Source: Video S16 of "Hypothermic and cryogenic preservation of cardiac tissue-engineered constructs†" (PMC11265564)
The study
The authors build cardiac constructs from human iPSC-derived cardiomyocytes and human fetal cardiac fibroblasts in a gelatin-collagen hydrogel, supported by a hexagonal polycaprolactone fibre mesh (side 400 µm). They store the constructs for three days, cold (4 °C) or frozen, and test viability, function and metabolism after rewarming.

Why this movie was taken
It is the fast-freezing member of a set of three calcium recordings (unpreserved control, cold storage in HypoThermosol, fast freezing). The construct was cultured for 7 days, soaked in DMSO freezing medium, dipped in a −80 °C isopropanol bath, kept at −150 °C, thawed at 37 °C and cultured again. The supplement labels it D7+4; the text says calcium was imaged at D7+3. Green is Cal-520, a dye that brightens when calcium rises. Single panel, widefield fluorescence (Leica Thunder); the methods state 30 s recordings. Whether centre or periphery is shown is not stated. No printed clock or scale bar.

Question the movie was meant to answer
Does the calcium signal change over time in a construct after fast freezing and rewarming, and if so where, and how are changes in different regions related?

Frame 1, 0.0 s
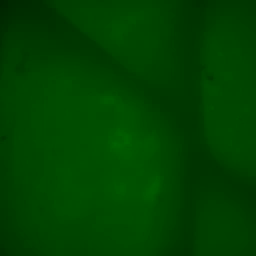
The construct is a small piece of engineered heart muscle: human iPSC-derived cardiomyocytes and fetal cardiac fibroblasts share a gelatin-collagen gel, held by polycaprolactone fibres that probably form the dark bands dividing this field into compartments. In a working cardiomyocyte, an action potential opens L-type calcium channels, the entering calcium triggers further release from the sarcoplasmic reticulum, and SERCA and the sodium-calcium exchanger then clear it so the cell relaxes. Gap junctions let excitation pass between neighbours, so coupled tissue should flash together or in a travelling wave. Freezing threatens each step, since ice and osmotic stress can rupture membranes, empty calcium stores or break cell contacts; the recording asks whether cycling and coupling survived.

At this moment Cal-520 gives a dim, diffuse signal across the gel compartments, with a few brighter patches in the largest one, near its border with the mesh. That fits tissue resting between beats, but equally tissue that is not cycling. The patches could be dense cell clusters, cells with raised calcium or cells holding more dye; Cal-520 is not ratiometric, so brightness alone cannot separate these. Widefield blur from deeper layers hides most cell outlines. Only change over time can show activity.

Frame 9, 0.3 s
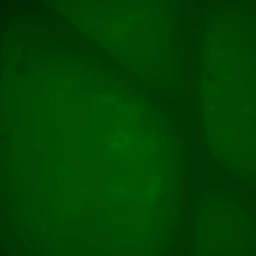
Calcium stays close to its starting level through most of the construct in this first third of a second, with no flash or travelling wave crossing the gel. The one candidate for activity is a small cell patch at the upper border of the largest compartment. Its Cal-520 signal holds for about 0.1 s, then fades and remains lower, while the ring-shaped cluster and the elongated patch nearer the mesh change little.

The fading could be the tail of a local calcium transient, as SERCA and the sodium-calcium exchanger clear the cytosol; in iPSC-derived cardiomyocytes this decay commonly takes a few hundred milliseconds. No rise was captured, however, and slight tissue movement or defocus, perhaps from contraction, could also dim a patch this faint, as could compression. If it is calcium, cells here are not all in the same phase, but a repeat is needed to show cycling. The steady clusters may be between beats, non-cycling or fibroblasts.

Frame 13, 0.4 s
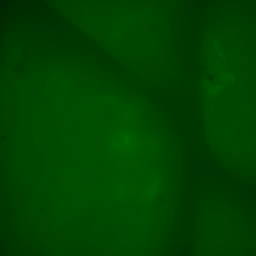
A cluster of cells in the compartment across the mesh from the largest one has probably just fired a calcium transient, the first clear rise in this recording. Cal-520 brightens within about 0.1 s in adjoining patches beside the mesh border, with a fainter streak and spot nearby, where only dim traces showed before. That speed fits a cardiomyocyte upstroke, in which L-type entry triggers sarcoplasmic reticulum release; fibroblast calcium signals are usually slower. If so, some thawed cells kept intact membranes, loaded stores and working release channels.

The ring-shaped cluster in the largest compartment brightens at the same moment, but more weakly and mainly on its side facing the mesh, while its far rim, the elongated patch and the upper-border patch do not rise. Activation therefore reaches two places without being construct-wide. The two groups could share excitation, or simply coincide; one event cannot tell, and no direction of spread can be read. Compression may sharpen the apparent onset and make it look more simultaneous than it was, so decay and repetition are the next tests.

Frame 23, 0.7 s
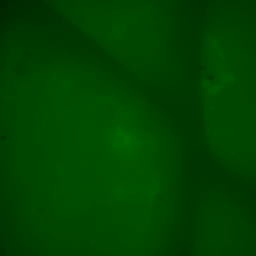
Different cell groups in the construct are now changing in opposite directions, so calcium, if that is what the dye reports here, is not rising and falling together. In the largest compartment, the mesh-facing side of the ring-shaped cluster and the flank beside it keep gaining Cal-520 signal, filling in around the dim centre, while the far rim changes little. The elongated patch beside the mesh fades towards the background over the same 0.3 s. No front travels between them. Poorly coupled cells at different phases of their cycles could produce this, with SERCA and the sodium-calcium exchanger clearing calcium in one group as it rises in another. The tissue does not shift measurably, so contraction moving cells through focus is a weaker explanation.

The cluster across the mesh stays bright, with no decay 0.3 s after its rise. iPSC-derived cardiomyocyte transients often last longer than this, so a plateau still fits a slow transient. Compression may have sharpened the step, but the quiet gel nearby did not step with it. A fall and a second rise are still needed.

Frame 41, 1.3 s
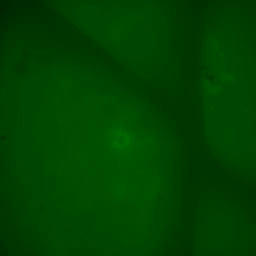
The ring-shaped cluster in the largest compartment contains cells that do not fire together. Its far rim strengthens between about 1.1 and 1.4 s, giving a more complete rim around a dim centre, while the flank facing the mesh, which rose about 0.7 s earlier, is losing signal. If the compartment is one 400 µm-sided mesh cell, the ring spans several tens of micrometres, so it is probably a group of cells rather than one cell around its nucleus. Cal-520 rising on one side and falling on the other argues against simple refocusing, though compression may shape the exact steps.

Across the mesh, the cluster holds its signal for about 0.8 s after its step and has just begun to fade, losing roughly a third of its rise by now. A fast rise, a plateau and the start of a decline fit a slow cardiomyocyte transient that SERCA and the exchanger are beginning to clear. A plateau of steady dye would not fall. No wave links the two compartments, and no group has yet shown a full cycle.

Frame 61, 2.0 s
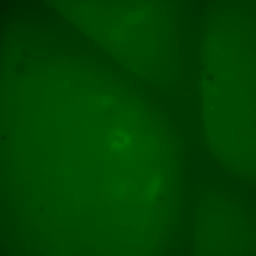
Separate cell groups now appear to cycle calcium out of phase, the strongest sign so far that some cardiomyocytes kept working after thawing. The cluster across the mesh finishes losing its Cal-520 signal by about 1.7 s, completing a rise, plateau and fall of about 1.3 s. That looks like a slow transient, with SERCA and the exchanger probably clearing calcium after a long plateau.

Meanwhile, two patches in the compartment above brighten between about 1.4 and 1.6 s. In the largest compartment, the elongated patch, which had faded earlier, brightens again abruptly by 1.7 s, and the upper-border patch returns by 1.9 s. The ring's far rim, lit just before these, stays bright until about 1.8 s and then begins to soften. Neighbouring groups do not light in order of position, so no simple wave links them. Opposite changes in different places argue against whole-field defocus, though compression may blur exact onsets. Weak coupling or separate local pacemakers could explain the staggered timing; another cycle would show whether it is fixed.

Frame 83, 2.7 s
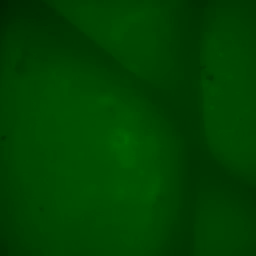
Several cell groups are now losing calcium signal over the same half second or so, a gradual decline that fits SERCA and the sodium-calcium exchanger clearing the cytosol. The elongated patch beside the mesh, bright at 2.0 s, fades steadily and is almost lost in the background by 2.7 s. Because it also faded before its return near 1.7 s, this is its second decline, the best evidence yet of repeated cycling, with about 2 s between fades. The two patches in the compartment above also dim, and the ring's rim weakens gradually from about 1.9 to 2.6 s.

Just below the ring, a neighbouring cell group brightens from about 2.1 s and stays raised as the ring dims. Calcium could have been triggered there through weak coupling, or that group may simply keep its own rhythm; one such sequence cannot tell. Its opposite change argues against uniform defocus, though local movement or compression could still soften these faint signals. No wave crosses the compartment.

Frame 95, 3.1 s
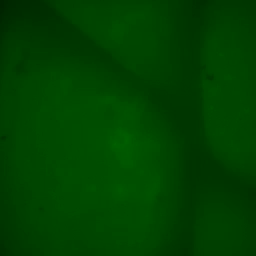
The upper-border patch in the largest compartment is clearing calcium again. Its Cal-520 signal, which returned near 1.8 s, holds until about 2.4 s and then declines over roughly half a second to a faint remnant, as expected if SERCA and the exchanger clear it gradually. Compression breaks this decline into small steps, the last near 2.9 s, but does not by itself explain it, because the signal is already falling beforehand. This is its second fall, about 2.5 s after the first, a slightly longer gap than the roughly 2 s between the elongated patch's fades. One interval each is too little to show that the groups keep separate rhythms.

The ring loses some contrast along its rim but does not disappear, and the cell group just below it stays raised about a second after brightening. Slow clearance could prolong such a signal, but so could a fibroblast response. Across the mesh, the cluster that fired earlier shows no second rise yet, so its cycling remains unproven. No wave crosses the construct.

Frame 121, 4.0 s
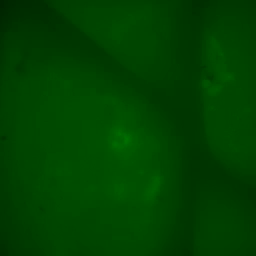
The cell cluster across the mesh fires again, the clearest evidence so far that some cardiomyocytes cycle calcium repeatedly after thawing. The same adjoining patches and streak brighten together between 3.3 and 3.4 s, about 3 s after their first rise and with a fall in between, so the earlier step was probably a real transient and not a compression refresh. Refilling and re-releasing calcium implies working SERCA and release channels. The signal is still up at 4.0 s, matching the earlier slow plateau.

In the largest compartment, the ring strengthens from about 3.7 s and the elongated patch reappears by 3.9 s, roughly 2.2 s after its previous rise, while the group below the ring fades. Ring and patch now rise almost together, but they were staggered last time, and their delay after the cluster across the mesh has shortened. Shifting delays favour separate pacemakers over fixed conduction, though weak, intermittent coupling remains possible.

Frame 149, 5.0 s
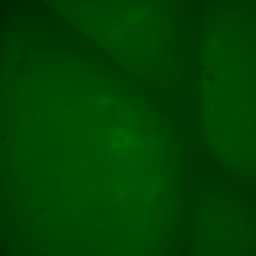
Three cell groups now repeat at roughly 3 s intervals, so thawed cardiomyocytes are probably refilling and releasing calcium in local rhythms. The cluster across the mesh fades between about 4.2 and 4.7 s, closing a second transient of just over a second, much like its first, as SERCA and the sodium-calcium exchanger probably clear its calcium. The brighter patch in the compartment above rises near 4.4 s, some 3 s after its previous rise, and the upper-border patch returns by 4.7 s, about 2.8 s after its own. The fainter patch above rose slightly earlier, so those two patches need not be one unit.

The brighter patch above trails the cluster by about 1 s both times. Cardiac conduction over this distance should be far faster, so similar separate rhythms seem likelier than direct spread, though two cycles cannot exclude slow or indirect coupling. The elongated patch fades again by 5.0 s, about 2.2 s after its last decline, keeping a shorter cycle. The ring, at its brightest so far near 4.5 s, weakens only at the end.

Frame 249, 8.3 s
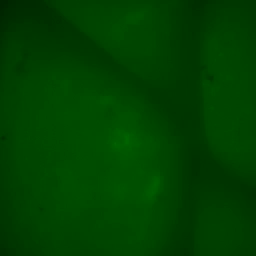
Cardiomyocyte groups keep cycling calcium at their own rates, and their order of firing has now changed, which is the strongest argument yet against one shared pacemaker with fixed conduction. The elongated patch rises between 5.5 and 6.1 s, fades, and rises again by 8.3 s, still close to its 2.2 s cycle. The cluster across the mesh fires a third time between 6.1 and 6.6 s and has faded by 7.7 s, keeping near 3 s. The faster patch trailed this cluster twice but now precedes it, as two independent rhythms would.

The brighter patch above follows the cluster across the mesh for a third time, rising near 7.4 s with the upper-border patch. That repeated order keeps weak coupling possible, although similar periods would also produce it. The ring's rim rises near 6.3 s, and as it softens the flank facing the mesh brightens near 7.4 s, so the ring never vanishes. The group below fires again at 6.3 s, about 4.2 s after its first rise and this time with the ring, not as it dims. Repeated release and clearance implies working stores, SERCA and exchanger, but synchrony is missing.

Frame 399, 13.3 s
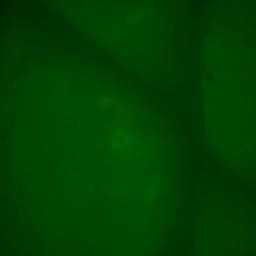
Cardiomyocyte groups keep their local rhythms, with no sign of running down, so stores still seem to refill between releases. The elongated patch fires near 10.3 and 12.4 s, staying near a 2.2 s cycle. The cluster across the mesh fires near 9.0 and 11.8 s and clears by 13.3 s, a cycle of 2.8 s. The group below the ring fires again near 10.8 s, more than 4 s after its last rise, so it keeps the slowest rhythm here.

The upper-border patch and the brighter patch above rise within about 0.1 s of each other near 10.2 and again near 13.1 s, though they were staggered at first. Coupling through tissue bridging the mesh is possible, but so are similar periods drifting into phase. Both follow the cluster across the mesh by over a second, too slow for ordinary cardiac conduction. The fainter patch above keeps a different beat, rising near 9.2 and 11.8 s, so it is not tied to its brighter neighbour. The ring peaks near 12.0 s, while the elongated patch is silent, so activity remains unsynchronised construct-wide.

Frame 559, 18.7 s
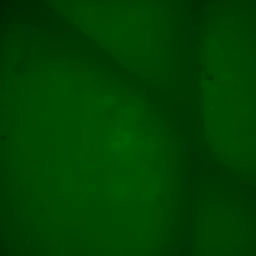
The ring-shaped cluster gives a clear calcium transient, one of several since the recording began. Its Cal-520 signal rises within about 0.3 s, between 16.3 and 16.6 s, stays high for most of a second, then softens by 18.0 s. This fast rise and slow fall favours cardiomyocyte release and clearance over a fibroblast signal or refocusing, especially as the upper-border patch and the brighter patch above fade soon after the ring rises.

The ring also fired near 14.1 s, and the elongated patch followed it by about 0.4 s then and about 0.3 s now, whereas it had been silent when the ring peaked near 12.0 s, so their phases still drift. The cluster across the mesh fires near 14.6 and 17.4 s, keeping 2.8 s, and has nearly cleared by 18.7 s. The group below the ring fires once, near 15.1 s. The upper-border patch and the brighter patch above rose almost together near 15.8 s. Now the border patch has just returned while the patch above is still dim, a difference too brief to settle whether they are coupled. Local cycling persists, without construct-wide synchrony.

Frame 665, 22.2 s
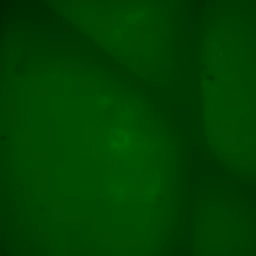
Surviving cardiomyocyte groups keep at least three rhythms, even where two of them look synchronised. The ring and the elongated patch brighten together near 18.9 s and again near 21.1 s, with the ring softened and the patch lost between. They also rose within about half a second of each other near 14 and 16.5 s, with the ring leading, so the gap has been closing. Weak coupling may be holding them in step, though similar pacemaker rates passing through alignment would look the same.

A slower rhythm, near 2.8 s, continues elsewhere. The cluster across the mesh fires near 20.2 s and has largely cleared by 21.6 s, when the upper-border patch returns, and the brighter patch above follows within about 0.2 s and is bright at 22.2 s. Those two were also nearly simultaneous near 18.7 s, but early on the patch above rose first, so a fixed direction of spread between them is not supported. The group below the ring fires near 19.0 s, about 4 s after its last rise. Repeated release and clearance shows no run-down, but the construct still lacks a common beat.

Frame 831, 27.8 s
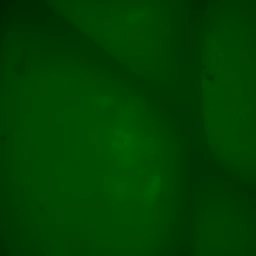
Cardiomyocyte groups still cycle calcium near the end of the recording, but the ring and elongated patch no longer fire together, so my suggestion that weak coupling held them in step is weaker. The elongated patch rises near 25.5 s and the ring near 26.1 s, reversing their order near 16.5 s. The patch then clears and fires again by 27.7 s, about 2.2 s later, after most of the ring's rim has faded. Independent pacemakers with slightly different rates fit this best.

The cluster across the mesh fires near 23.0 and 25.9 s and clears by about 27.5 s, keeping its 2.8 s cycle. The upper-border patch follows by 27.0 s and the brighter patch above by 27.5 s. That half-second gap was 0.2 s or less one cycle earlier, so these two are slipping apart, which argues against firm coupling between them. The group below the ring fires near 22.7 and again near 26.9 s, the second time as the ring dims. It has also fired together with the ring, so its own cycle of about 4 s explains it better than triggering by the ring. Thawed cells therefore keep releasing and clearing calcium, but locally.

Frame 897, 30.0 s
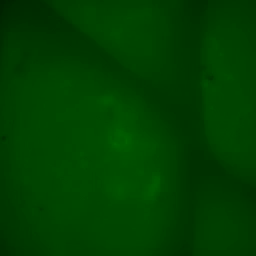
Cardiomyocyte groups are still releasing and clearing calcium as the recording ends. The ring fires again between about 28.0 and 28.5 s and fades gradually by 30.0 s. The elongated patch clears before 28.9 s and is back near 29.8 s, again 2.2 s after its last rise. The patch trailed the ring near 16.5 s, matched it around 20 s and now leads by about half a second. That gradual slip fits two pacemakers with slightly different rates better than fixed conduction, though weak interaction could remain.

The cluster across the mesh fires near 28.7 s and has largely cleared by 30.0 s, when the upper-border patch has returned. The brighter patch above has not yet fired again, while its fainter neighbour rises briefly near 29.3 s on its own rhythm.

Over 30 s, then, this thawed field shows repeated but local calcium cycling, with no common beat and no obvious run-down. Stores and clearance probably work in the surviving cells. The companion unpreserved recording flashes across almost its whole field at once, so asynchrony is not usual for this kind of construct; sparse survivors or lost coupling after freezing could explain it. One field per condition cannot prove that freezing was the cause.

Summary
In this engineered heart tissue, cardiomyocytes release calcium, then SERCA and the sodium-calcium exchanger clear it; well-coupled cells should do this together. Here, after freezing and thawing, small cell groups cycle calcium separately in a dim gel, some of them only as faint, blurred patches. The elongated patch shows 14 abrupt rises from about 1.7 to 29.8 s, each fading over roughly a second, about 2.2 s apart and without run-down. The cluster across the mesh fires 11 times from 0.4 to 28.7 s, every 2.8 s, and the upper-border patch and the brighter patch above run at 2.8–2.9 s. The fainter patch above repeats near 2.5 s. The ring's rim averages about 2.45 s, its flank facing the mesh about 3.4 s, and the group below it about 4.1 s. The rim leads the elongated patch near 16.5 s, matches it near 19–21 s and trails it by 28 s. Some surviving cells therefore probably have working stores, release and clearance, but no wave or common beat appears.

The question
Yes, calcium signal clearly changes over time, in local groups: the cluster across the mesh is bright at 0.7 and 4.0 s and largely cleared at 13.3 and 30.0 s, while the elongated patch is faint at 1.3 s and bright at 4.0 and 30.0 s. Regions are mostly asynchronous, with different periods and slipping phases, best explained by separate pacemakers. Weak interaction is not excluded. The companion recordings, identified by file order, look different. The unpreserved construct brightens across nearly the whole field within about 0.1 s, 14 times in 30 s, and moves visibly. The cold-stored one also fires as a unit, but only six times. The frozen field shows no measurable bulk movement. Lost coupling or cells after freezing fits this contrast, but one field per condition cannot prove it. Raw, non-ratiometric widefield signal cannot give calcium levels or the fraction of living cells.

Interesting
1. The elongated patch keeps a nearly constant period while its neighbours run at other rates, suggesting a stable local pacemaker unaffected by them. Confidence is high for the regularity, moderate for independence. Voltage imaging, or blocking pacemaker current or ryanodine receptors, could show what sets it.

2. The upper-border patch stays roughly 1.0–1.4 s behind the cluster across the mesh. The brighter patch above rises about 0.4 s before the border patch at first, within 0.2 s of it from about 4.6 to 24 s, and 0.5 s after it near 27 s. This could be temporary weak coupling between those two, or similar rates drifting through phase; confidence is low. Pacing one group, or applying a gap-junction blocker, would test this.

3. The group below the ring fires seven times, near 2.1, 6.3, 10.8, 15.1, 19.0, 22.7 and 26.9 s, with no fixed relation to the ring. A fast rise and roughly one-second decline suggest a slow cardiomyocyte pacemaker, and neighbours within a few cell lengths of each other thus keep different rates. Confidence is high for the repetition and low for cell type. Cell-type reporters and confocal imaging would settle it.

